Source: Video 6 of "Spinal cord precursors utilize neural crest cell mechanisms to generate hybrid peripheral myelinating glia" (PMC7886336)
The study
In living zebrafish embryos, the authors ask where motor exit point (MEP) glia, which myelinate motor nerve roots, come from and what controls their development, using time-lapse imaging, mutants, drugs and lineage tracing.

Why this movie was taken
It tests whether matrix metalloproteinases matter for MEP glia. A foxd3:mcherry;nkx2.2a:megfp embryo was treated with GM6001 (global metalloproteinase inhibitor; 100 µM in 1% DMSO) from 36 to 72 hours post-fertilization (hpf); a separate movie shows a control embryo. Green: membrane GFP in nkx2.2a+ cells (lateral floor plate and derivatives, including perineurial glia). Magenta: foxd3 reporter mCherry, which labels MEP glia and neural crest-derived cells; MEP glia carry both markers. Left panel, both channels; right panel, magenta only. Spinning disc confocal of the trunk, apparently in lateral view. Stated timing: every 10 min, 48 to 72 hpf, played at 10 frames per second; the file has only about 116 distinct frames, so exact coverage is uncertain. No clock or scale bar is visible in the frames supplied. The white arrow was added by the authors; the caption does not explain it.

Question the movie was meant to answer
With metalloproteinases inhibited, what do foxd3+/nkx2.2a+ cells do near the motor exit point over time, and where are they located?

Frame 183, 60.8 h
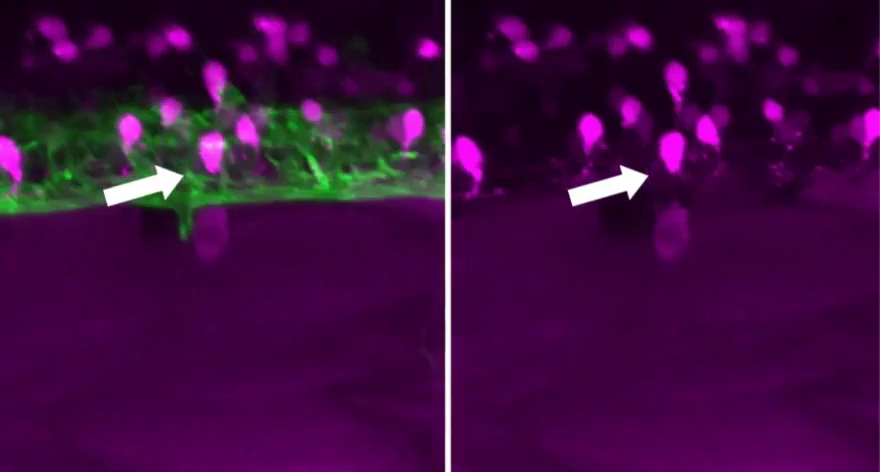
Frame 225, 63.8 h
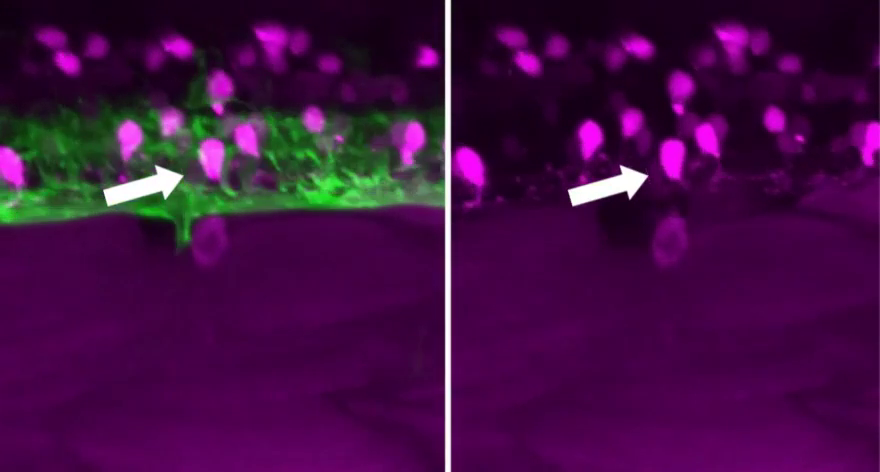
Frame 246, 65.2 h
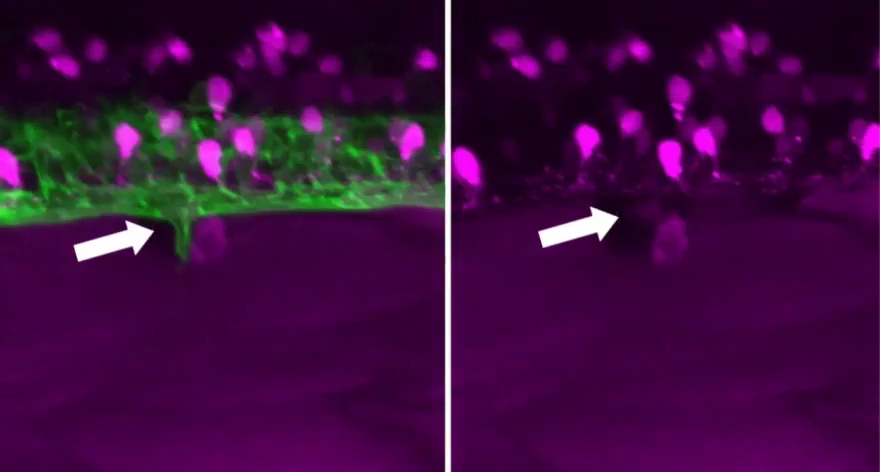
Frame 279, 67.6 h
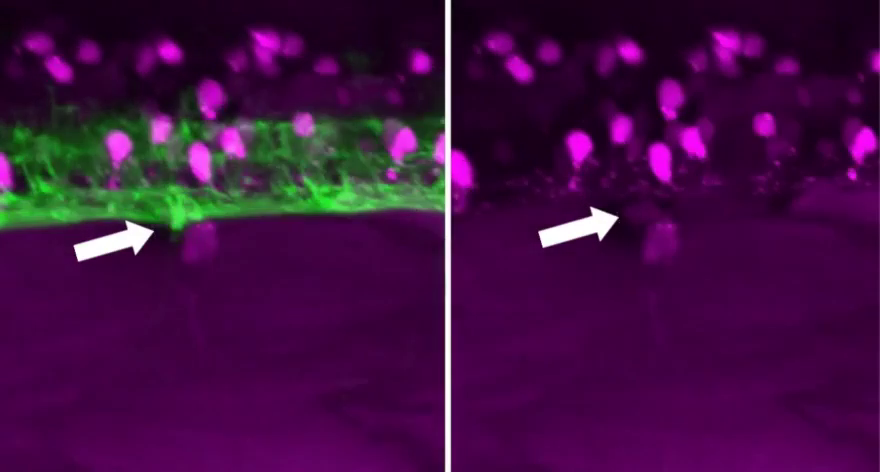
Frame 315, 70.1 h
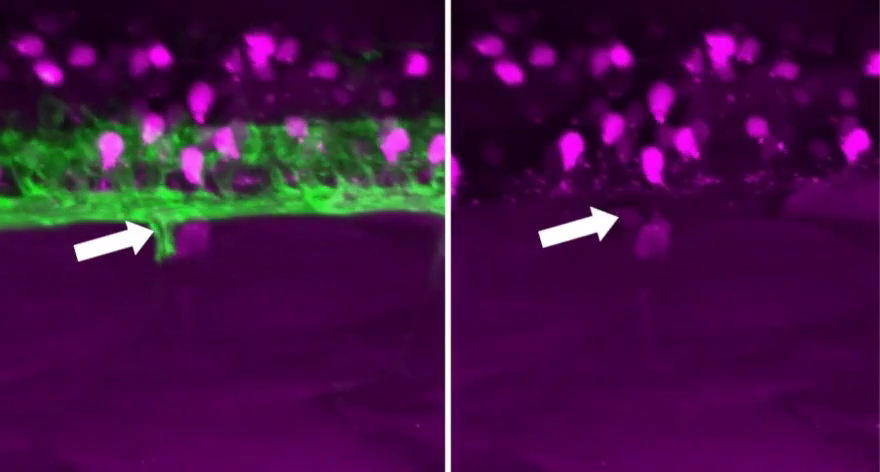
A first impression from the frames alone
After about ten hours of waiting, the dim foxd3+ cell drops to the exit point in one fast step. Seen: the dim foxd3+ cell holds above the exit point from about 54.3 h. Between about 64.0 and 64.4 h its signal disappears there and appears in the edge band, and the upper place stays empty. A nkx2.2a+ strand had linked that place to the finger on the root from about 62.3 h. Inference: a leading process was laid down first and the soma was then pulled along it, as in saltatory nuclear translocation. If so, GM6001 spares delamination and soma transport within the cord. The cell is dim and overlapped, so a change in two neighbouring cells is not excluded.

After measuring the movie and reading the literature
Drug-treated glial cell drops to exit, then stalls
In one fish embryo treated with a blocker of tissue-cutting enzymes, a future nerve-root glial cell waited for hours, dropped to the spinal cord's edge within about two frames and stopped there; one untreated cell made the same quick drop and carried on out.

MEP glia arise in the floor of the spinal cord and leave along the motor nerve root. GM6001, which blocks metalloproteinases, largely prevents this. The question was whether the dim foxd3+ cell here really drops to the exit point in one quick step.

What cannot be tested comes first. There is one treated embryo, no nuclear marker and no z-stack. Nothing here can say how often the drop happens under the drug, whether it is delayed, or what drives it.

The step itself is real. With drift removed, the patch beside the bright neighbour falls from about 73 to 53 grey levels and the edge band rises from 37 to 65 between frames 228 and 234, while muscle, cord, the neighbour and the ganglion neuron stay flat. It is the largest lasting rise in the arrow-free edge band. Both places are lit in the middle frame, and a GFP-bright patch follows down. One measurement does not fit neatly: the gain below is 2.5 times the visible loss above. The upper site is half hidden by a saturated cell, so this may be masking, but two cells remain possible (about 13%). The wait is at least ten nominal hours; the cell was there before the arrow.

Across the other movies, one control can be scored. In untreated Video 7 the labelled nucleus waits, stretches and reaches the edge within two frames, near 56 hpf. Videos 1, 3 and 5 start too late. The extra cell in the foxd3 mRNA movie descends gradually, so abruptness is not a rule. The foxd3 mutant cell keeps its process at the border and never drops in 34 sampled frames.

The first reader proposed that a leading process is laid down and the soma is pulled along it. A strand does precede the drop, but the root stalk is present from frame 1 and other cells carry this GFP. Translocation down an existing radial process fits as well; the authors' schematic draws such a process.

The paper already reports that treated cells delaminate and stall at the edge. It counts positions and does not time the descent. Its Fig. 4A and D show treated cells that had not dropped. Squeezing out at about 56 hpf was described in 2014. What remains new is narrow: in one treated cell the quick drop occurred without crossing, in a form like one untreated cell. Timing drops in many nerves would test it.

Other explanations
1. Reciprocal change in two neighbouring cells: about 13%. For: no nuclear label, overlap with the bright cell, gain 2.5 times visible loss. Against: same two intervals, intermediate frame, form matches nuclear-marked Video 7.

2. Focus, splice or display artefact: about 2%. Against: flat references, sharpness and frame difference.

3. Passive displacement by neighbours or growth: about 5%. Against: neighbours do not jump.

Within the main explanation, not separable with these data:
a. Soma pulled along a newly laid leading process (first reader). For: strand before the drop. Against: stalk present from frame 1; nkx2.2a also marks perineurial glia and floor plate (established).
b. Translocation down an existing radial process. For: the paper calls these cells radial-glia-like, its schematic draws a cell with a process to the exit point, and the Video 2 mutant cell keeps such a process throughout. Against: no such process of this cell is resolved here.

Drug wearing off late: not testable; cells on nerves rise from 8.58% at 55 hpf to 31.78% at 72 hpf.

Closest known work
PMC7886336 (source, opened): nearest. Same movie and outcome (delaminate, then stall). Left as new: that the descent takes about two frames in this cell and looks like the untreated Video 7 cell.

PMC4181976 (Smith 2014, opened, passages): at about 56 hpf sox10+ or foxd3+ cells change shape, squeeze through the exit point and move down the root. Same cell type and time as Video 7; no MMP inhibition.

PMC3788140 (opened, passages): mmp17b knockdown, Marimastat and ONO-4817 mispattern trunk neural crest; no single-cell drop in the passages read.

PMC6190867 (opened by keyword): foxd3 on before exit. PMC10562931 (opened by keyword): no match for MMP or delamination.

PMC5945229 and PMC5653239 (abstracts only): nucleus moves basally, then apical endfoot withdraws; acto-myosin abscission. Neurons that stay in the CNS.

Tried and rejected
Focus jump, splice, gain change: rejected. Drift: removed by tracking the bright cell and DRG cell separately. First image-wide step search was swamped by arrows; the arrow-free edge-band search found frame 231 as the top event. First Video 7 track was clipped by the crop and redone. Signal conservation was tried as a one-cell test; it did not balance (gain 2.5 times loss) and is confounded by the saturated neighbour. Videos 1, 3 and 5 cannot be scored. Video 4 came out against a general abrupt drop. A general claim that GM6001 spares the drop was dropped: n is one. Searches found no report of this drop under MMP inhibition.

